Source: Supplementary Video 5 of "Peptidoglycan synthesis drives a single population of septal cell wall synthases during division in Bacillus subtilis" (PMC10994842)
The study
The authors image single molecules of PBP2B, a transpeptidase of the division machinery that helps build septal peptidoglycan, in live B. subtilis, and ask how its motion relates to cell wall synthesis and to the cytoskeletal protein FtsZ.

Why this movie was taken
It is an example of the drug-treated condition. Cells (strain SH147: HaloTag–PBP2B, GFP–FtsZ, Δhag) were treated with excess fosfomycin (500 µg/ml), which blocks synthesis of lipid II, the cell wall precursor, and imaged immediately afterwards in rich medium at 30 °C. The cell stands upright in an agarose micro-hole, so one division septum is viewed end-on. The greyscale signal is HaloTag–PBP2B, sparsely labelled with JFX554 ligand (250 pM) so that single molecules can be seen; GFP–FtsZ, used to find septa, is not shown. 561 nm HiLO illumination, 500 ms exposure, one frame per second; the printed clock (min:s) runs from 00:00 to 02:28. Scale bar 1 µm.

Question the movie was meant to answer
How, if at all, do labelled PBP2B molecules move at the septum when lipid II synthesis is inhibited?

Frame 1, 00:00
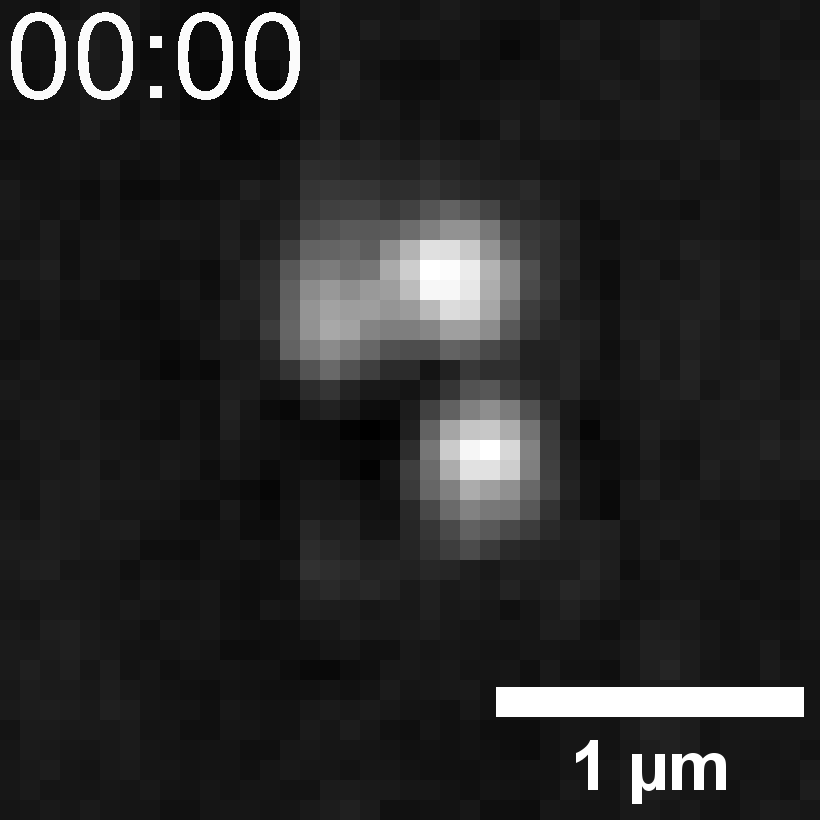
PBP2B is held at the division site here, probably within the septal synthesis machinery. Two compact bright spots about 0.6 µm apart and a dimmer, broader patch are arranged like part of a ring, as expected for a septum viewed down the cell's long axis. Sparse labelling means the dark stretches need not lack PBP2B, and each spot is probably one or a few molecules.

In a dividing *B. subtilis* cell, treadmilling FtsZ filaments organise the division machinery on the inner face of the membrane. Outside the membrane, FtsW polymerises lipid II into glycan strands and its partner PBP2B crosslinks them, so the septum grows inward. Fosfomycin blocks MurA, the first committed step of precursor synthesis, so lipid II should run out as the existing pool is consumed. If synthesis drives PBP2B around the septum, its circumferential motion should slow or stop; if FtsZ treadmilling carries it, motion should persist.

The bright spots stay compact over a 500 ms exposure, which argues against free membrane diffusion, since that would blur them. One frame cannot separate stationary molecules from slow, directed ones, because a synthase moving tens of nanometres per second would look equally sharp. The dimmer patch may be overlapping, out-of-focus or more mobile molecules.

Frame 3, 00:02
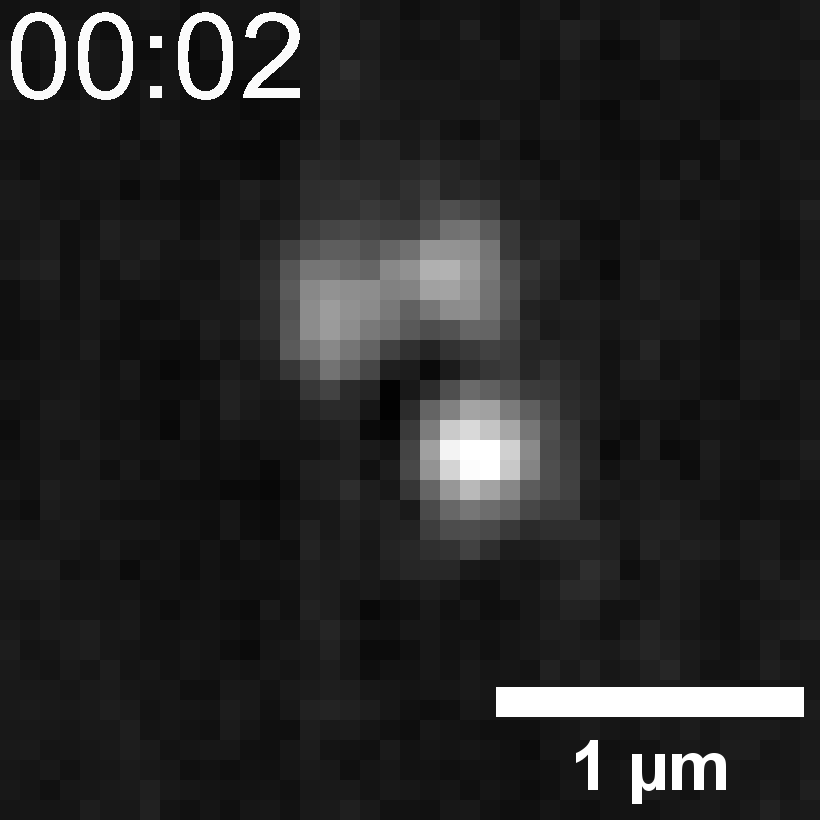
The labelled PBP2B stays put at the septum over these two seconds. The lower spot and the dimmer patch keep their positions to within about 65 nm, and the upper spot fades without travelling toward either neighbour. Holding position across successive exposures strengthens the case that these molecules are bound rather than diffusing in the membrane. The patch also persists in place, so freely mobile PBP2B is now a less likely explanation for it.

The upper spot loses about 40% of its brightness over two frames while the lower one loses none, so a change in illumination across the whole septum is unlikely. What remains is about as bright as the patch, as if one of two labelled molecules had been lost. Probably one of several overlapping dye molecules bleached or blinked; a PBP2B molecule leaving the complex or shifting out of focus would look similar.

The synthesis question is still open: at tens of nanometres per second, a moving synthase would cover only about 65 nm in this time.

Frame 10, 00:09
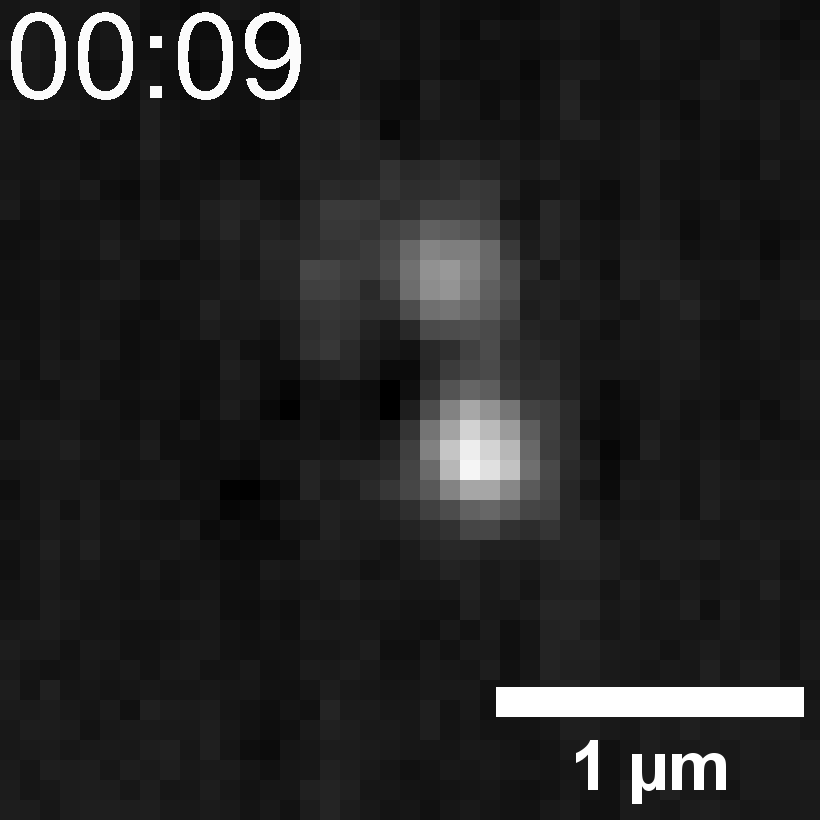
The two bound PBP2B populations still on show make no detectable progress around the septum: the upper and lower spots stay within about 65 nm of where they were seven seconds ago. In *B. subtilis*, FtsZ filaments in condensed rings treadmill at a median of about 28 nm/s (PMC8079713), so molecules carried along by them should have shifted some 200 nm by now. That weakens simple FtsZ-driven transport for these molecules, although about one filament in seven was immobile in that work, so a PBP2B riding a stalled filament would also stand still. Stalling for lack of lipid II fits, but very slow movement of about 10 nm/s would still be hard to see, and one cell cannot show that the drug caused the arrest.

The neighbouring patch holds its place until 00:07, then loses most of its signal by 00:09 without travelling. Neither remaining spot brightens, so its PBP2B did not visibly join them. Dye bleaching probably explains the loss, although unbinding into the membrane followed by rapid diffusion would look the same.

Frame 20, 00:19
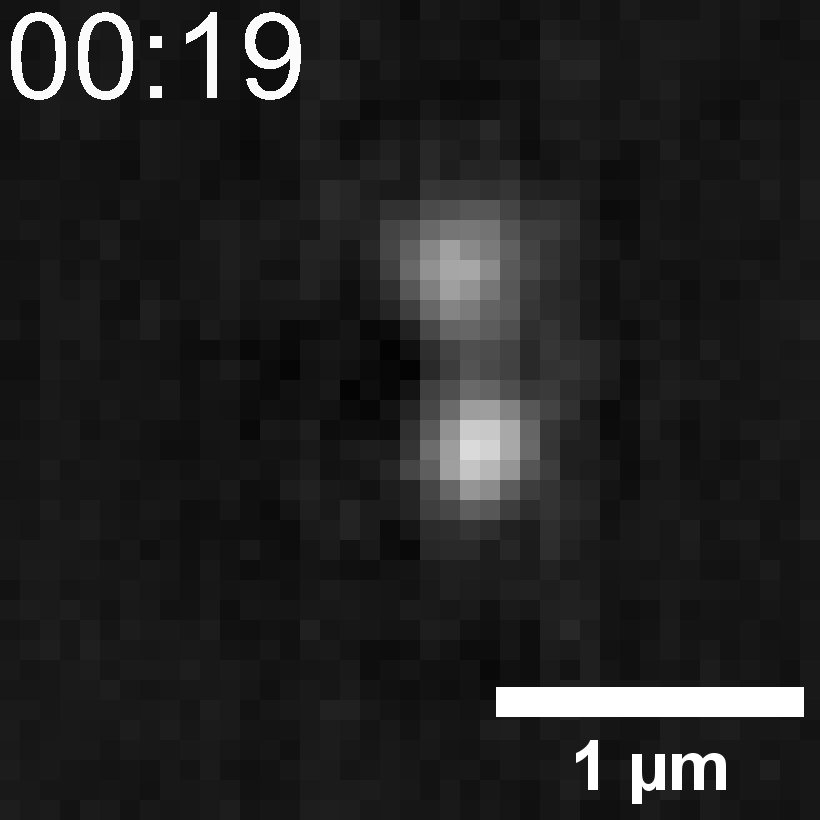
PBP2B stays arrested at the septum for another ten seconds. Both remaining bound populations have held their positions to within about 65 nm since early in the movie, and the distance between them is still close to 0.58 µm. The lower one has shifted by only about 15 nm since 00:09. The upper one settles about 35 nm to one side between 00:10 and 00:13 and then stays there. The two shifts do not match, so drift of the cell or stage does not explain them fully; slight play in the anchor, or the fading of overlapping signal from the third patch, could account for the upper one.

The longer dwell tightens the limit on movement. Steady motion at 10 nm/s, which I left open earlier, would have covered nearly 200 nm by now, so any net progress is probably only a few nanometres per second. That fits synthases stalled without lipid II yet still held in place, perhaps by partner proteins or the unfinished glycan strand. The movie cannot tell these anchors apart.

The remnant of the third patch fades almost to background by about 00:12. The upper spot shows no further stepwise loss and no recovery, which favours bleaching over a brief blink for its early dimming.

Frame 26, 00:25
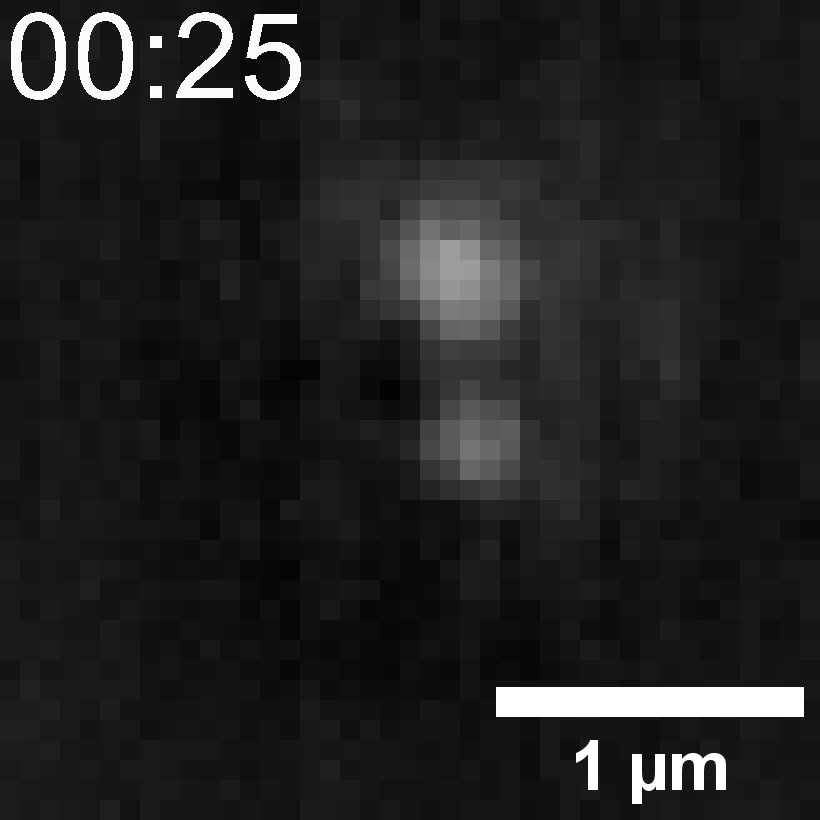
The lower PBP2B population loses more than half its signal while staying where it was. It holds or slightly gains brightness until 00:23, then falls over the next two exposures, while the upper population stays about as bright, so the loss is local to that spot. The signal left behind sits within about one camera pixel of the original position, so the spot probably held at least two labelled PBP2B molecules close together, and those remaining are still arrested. Separation from the upper spot is still about 0.57 µm.

Dye bleaching probably explains the drop; an event partway through an exposure could give the intermediate level at 00:24. However, a very faint haze appears on the far side of the septum at 00:24–00:25. It may be a mobile PBP2B molecule, and the timing leaves room for unbinding, but it is too weak to link to the lower spot. Nothing shows a molecule travelling around the ring.

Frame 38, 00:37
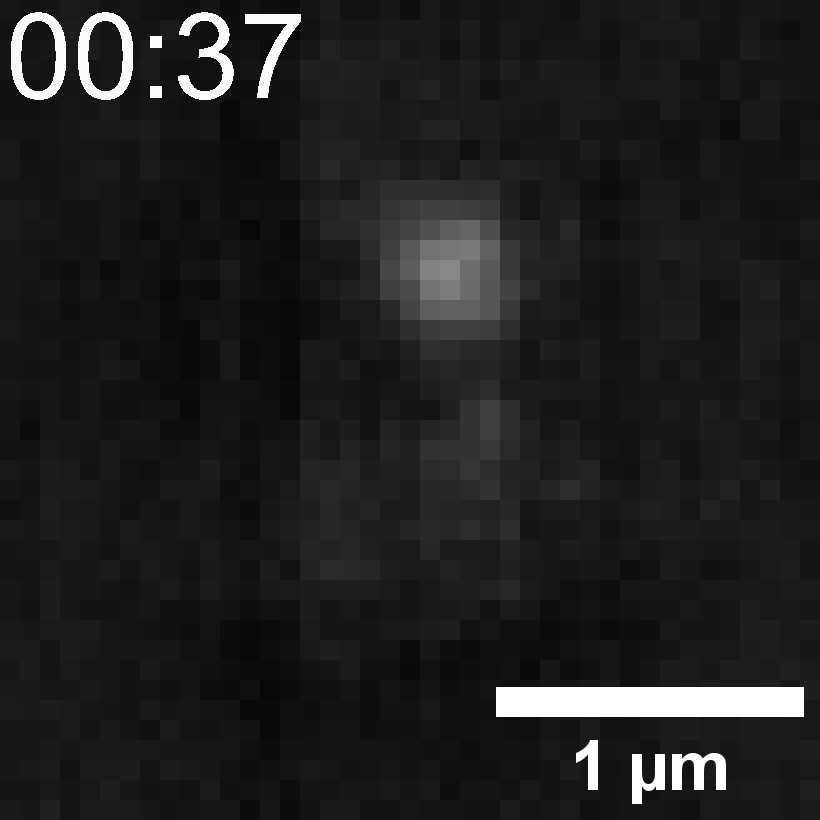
The upper PBP2B population stays arrested, while binding at the lower site now looks less permanent. The lower spot drops to a faint smear by 00:26, stays weak through 00:31, then brightens gradually to a compact spot at 00:34–00:35, about 50 nm nearer the upper spot than before, and disperses again by 00:37. Its recovery matches the 00:25 brightness but not the earlier, brighter level, so bleaching can still explain part of the first loss but not this reversible one.

A single dye that blinked should switch within an exposure or two, whereas this signal takes about four seconds to climb. The gradual change fits better with PBP2B, or the whole septum, tilting or shifting through focus. The upper population also brightens slightly up to 00:34 and dims by 00:37, which supports some shared focus change, but by far less than the lower one. Alternatively, PBP2B may unbind, diffuse in the membrane and be recaptured, by the same or several molecules. The broad haze spreading away from the lower site at 00:37, as the spot disappears, favours some mobile PBP2B, but its origin is unproven. None of these readings involves steady travel around the ring.

The upper spot is dimmer at 00:37 but has not shifted by more than about 35 nm; one frame cannot show whether that loss lasts.

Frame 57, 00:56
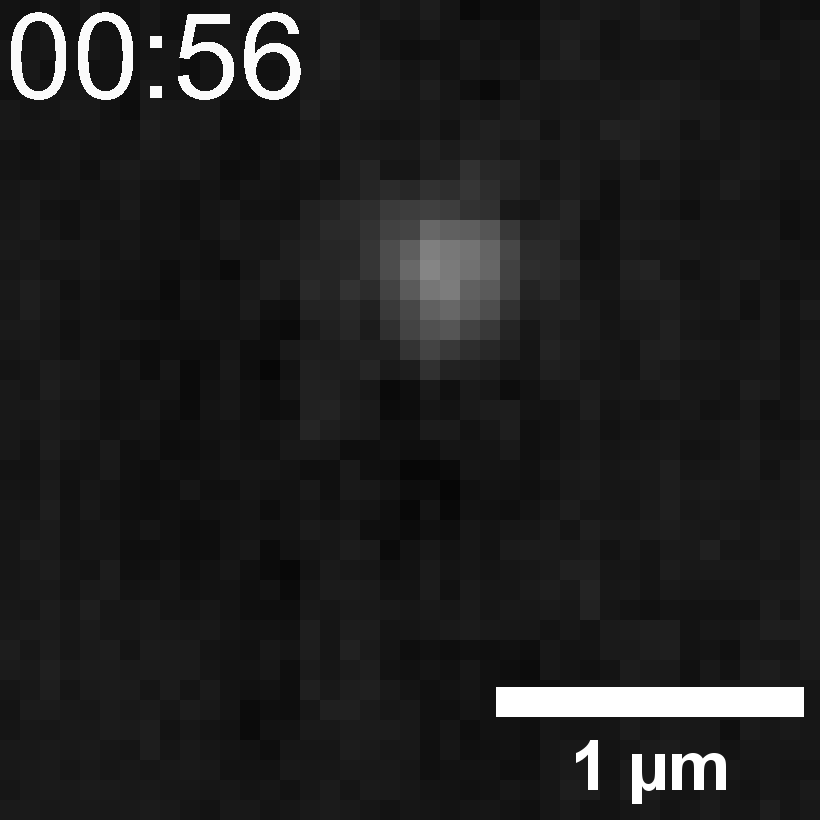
The upper PBP2B population remains arrested, and no labelled PBP2B is re-established at the lower site. The upper spot stays within about one camera pixel of its position at 00:37, and of where it began. Net travel of no more than about 65 nm in 56 seconds limits steady motion to roughly 1 nm/s, far below FtsZ treadmilling. Its binding has therefore outlasted any visible movement, as expected for a synthase stalled without lipid II but still anchored. With the lower spot gone, however, small drift can no longer be checked against a second marker.

The upper spot's dimming at 00:37 was not a lasting loss: it is brighter at 00:40 and then fluctuates without a clear step.

The haze near the lower site is gone by 00:40. Another very faint one appears toward the lower side at 00:43 and is gone by 00:46, possibly mobile PBP2B passing through focus. Bleaching or unbinding could each explain the lower site's prolonged darkness.

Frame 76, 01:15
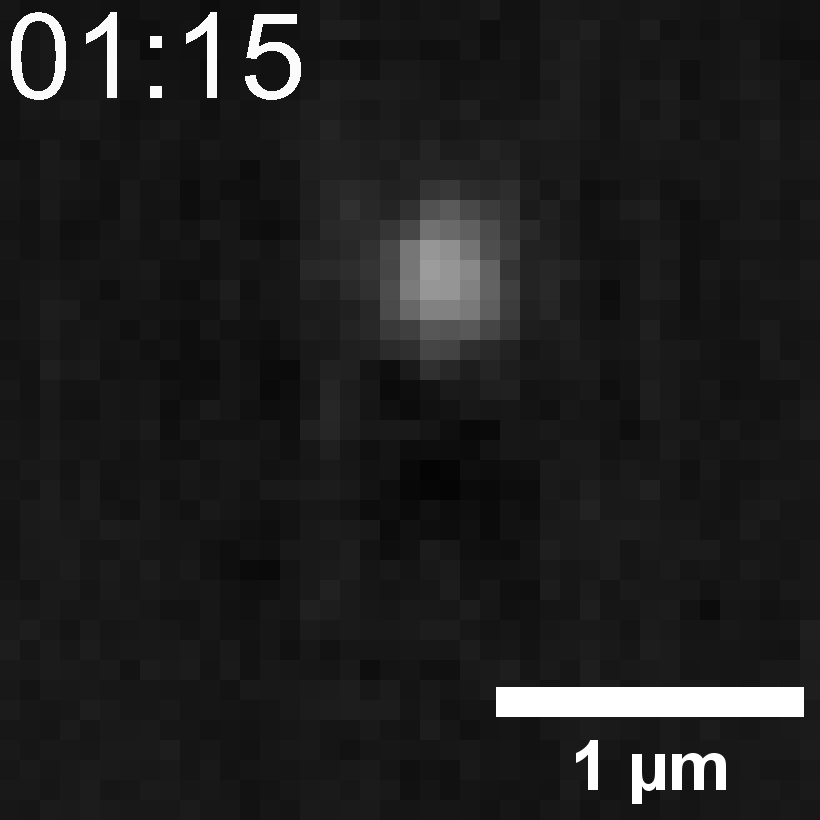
The remaining PBP2B population stays arrested for another 19 seconds. Its spot is compact throughout, and its centre wanders back and forth by no more than about one camera pixel, with no net direction. At the roughly 30 nm/s typical of FtsZ treadmilling, a carried molecule would have covered more than 2 µm since the movie began, about a full lap of a septum this size. This PBP2B shows no part of that journey.

Its brightness rises and falls without a lasting step, so there is no clear sign of bleaching, unbinding or a newly arriving labelled molecule. The binding therefore seems stable, as expected if loss of lipid II halts the synthase without releasing it, though what anchors it remains a guess. A dye or inactive protein stuck in place would look just as still, so this survivor alone cannot prove a stalled active enzyme.

No labelled PBP2B returns to the lower site, which still leaves its loss unexplained.

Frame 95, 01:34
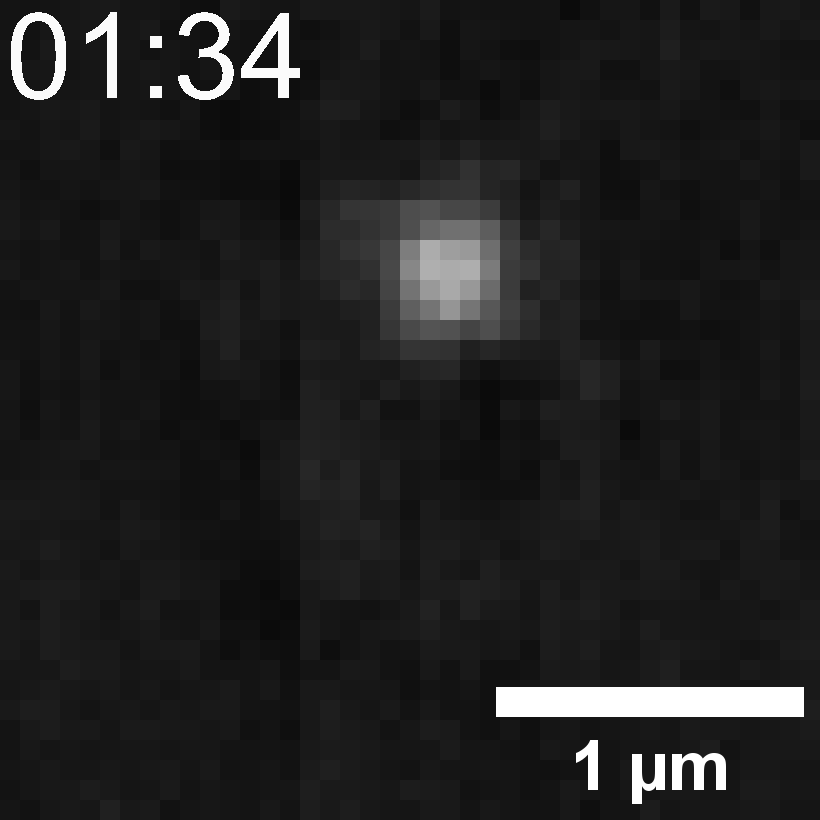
The surviving PBP2B population stays arrested at the septum. Its compact spot shifts by less than 65 nm without a consistent direction, and after 94 seconds its net movement is still no more than that, which lowers the limit on steady motion to roughly 0.7 nm/s. Its brightness flickers but shows no lasting step, so there is no sign of labelled molecules being lost or gained.

The long dwell also says something about the anchor. In treadmilling FtsZ filaments, individual subunits stay still while the filament's ends move, and subunits are exchanged: in *E. coli*, a bleached FtsZ ring recovers with a half-time of about 16 seconds (PMC9525312). A PBP2B tethered to one such subunit would probably look static for only tens of seconds, so a hold this long suggests something more stable, such as the synthase complex gripping the wall. This assumes FtsZ turns over at a similar rate here, which this movie does not show.

Faint signal beside the spot barely exceeds background, so it is not evidence of PBP2B leaving. The lower site remains dark.

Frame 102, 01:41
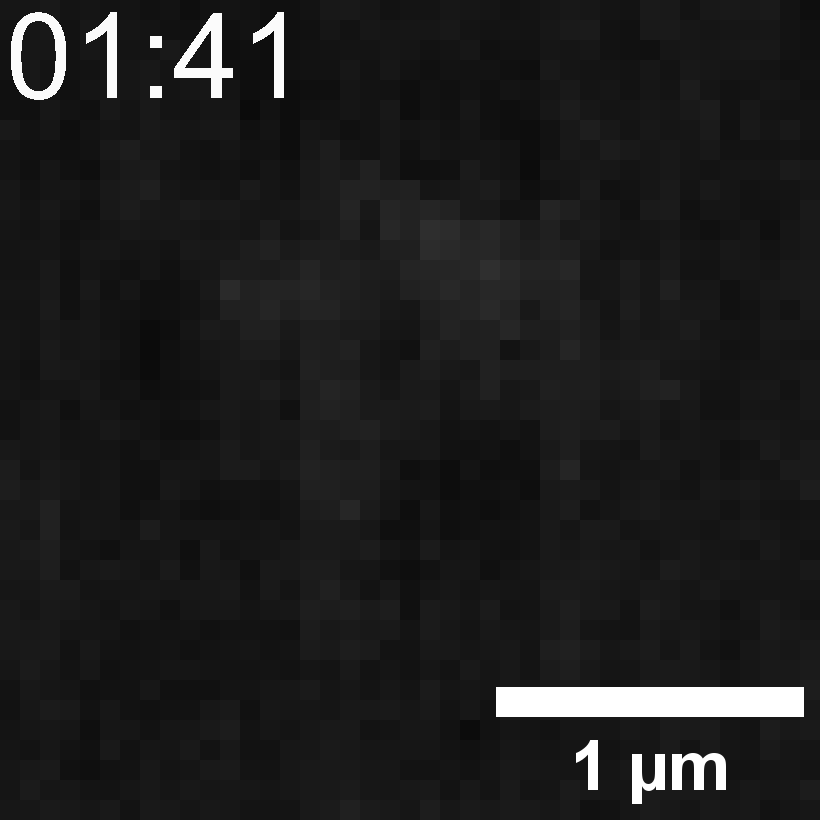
The last visible PBP2B population goes dark at the septum without having travelled around it. Its spot keeps its usual brightness until 01:38, dims at 01:39 to a level still within its earlier flicker, falls to roughly half by 01:40 and is nearly at background by 01:41. Its centre drifts some 30–50 nm to one side over the last two bright exposures. PBP2B was therefore seen bound at this site for about 100 seconds, unless one labelled molecule replaced another unnoticed, and the limit on net movement still holds.

Because 01:39 is no dimmer than some earlier moments, only the 01:40 level clearly needs explaining, and one dye that bleached partway through that exposure would give it. The population had kept about the same brightness since its early loss at 00:02, with no lasting step, which also fits a single labelled molecule at the end. The small sideways shift and the slightly broader spot at 01:40 leave room for loosening from the anchor or a shift out of focus. Bleaching remains the most likely cause, in which case the enzyme may still be held there unseen and 100 seconds is a minimum dwell.

A faint haze remains around the site at 01:41. It could be released, diffusing PBP2B, but it is too weak to tell.

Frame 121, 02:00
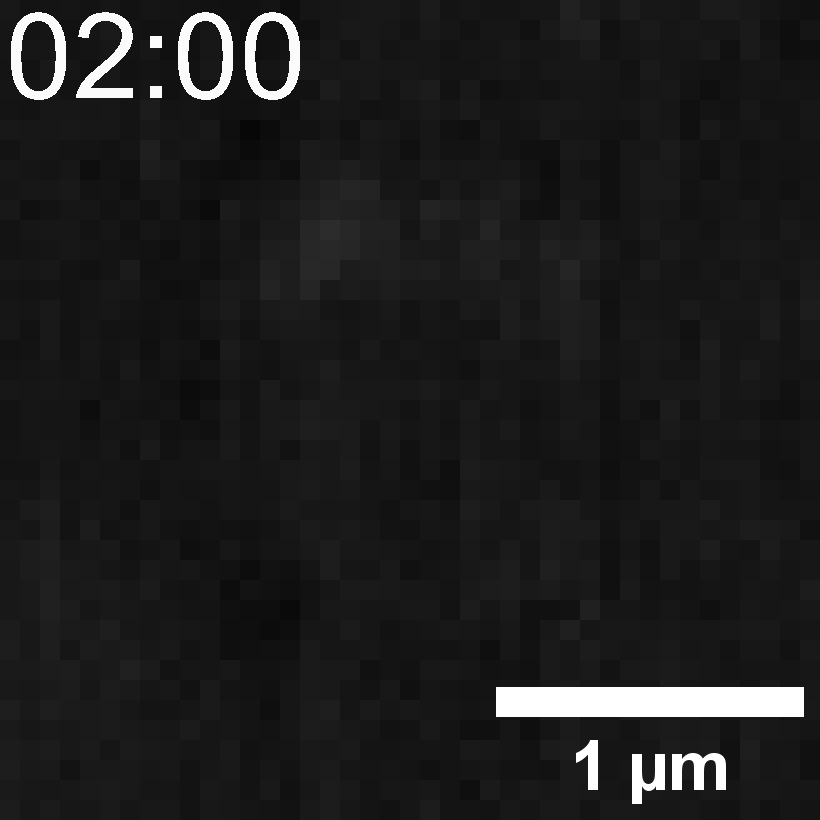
No labelled PBP2B is visibly held at the septum any more. Over these 19 seconds no compact spot reappears at either former binding site, so a short blink now looks unlikely for the upper spot's loss at 01:41. Bleaching still fits best, with unbinding also possible. Because few molecules carried dye to begin with and many have probably bleached, this darkness says little about how much PBP2B remains bound or how fast unlabelled molecules exchange.

The haze seen at 01:41 is gone from the binding site by 01:44. What persists is a very faint outline around a darker centre, about 0.8 by 1.2 µm, which shows best when these 19 seconds are averaged. It is strongest on one side, about 0.4 µm from the former spot, and slightly clearer there at 02:00. An outline of this size fits the edge of the upright cell, so it could be PBP2B diffusing in the membrane, out of focus along the side wall, or the cell's own fluorescence. Its two straight sides coincide with camera-column noise and are the least certain part. It contains no compact spot and nothing moves along it, so it is not evidence of travel around the ring.

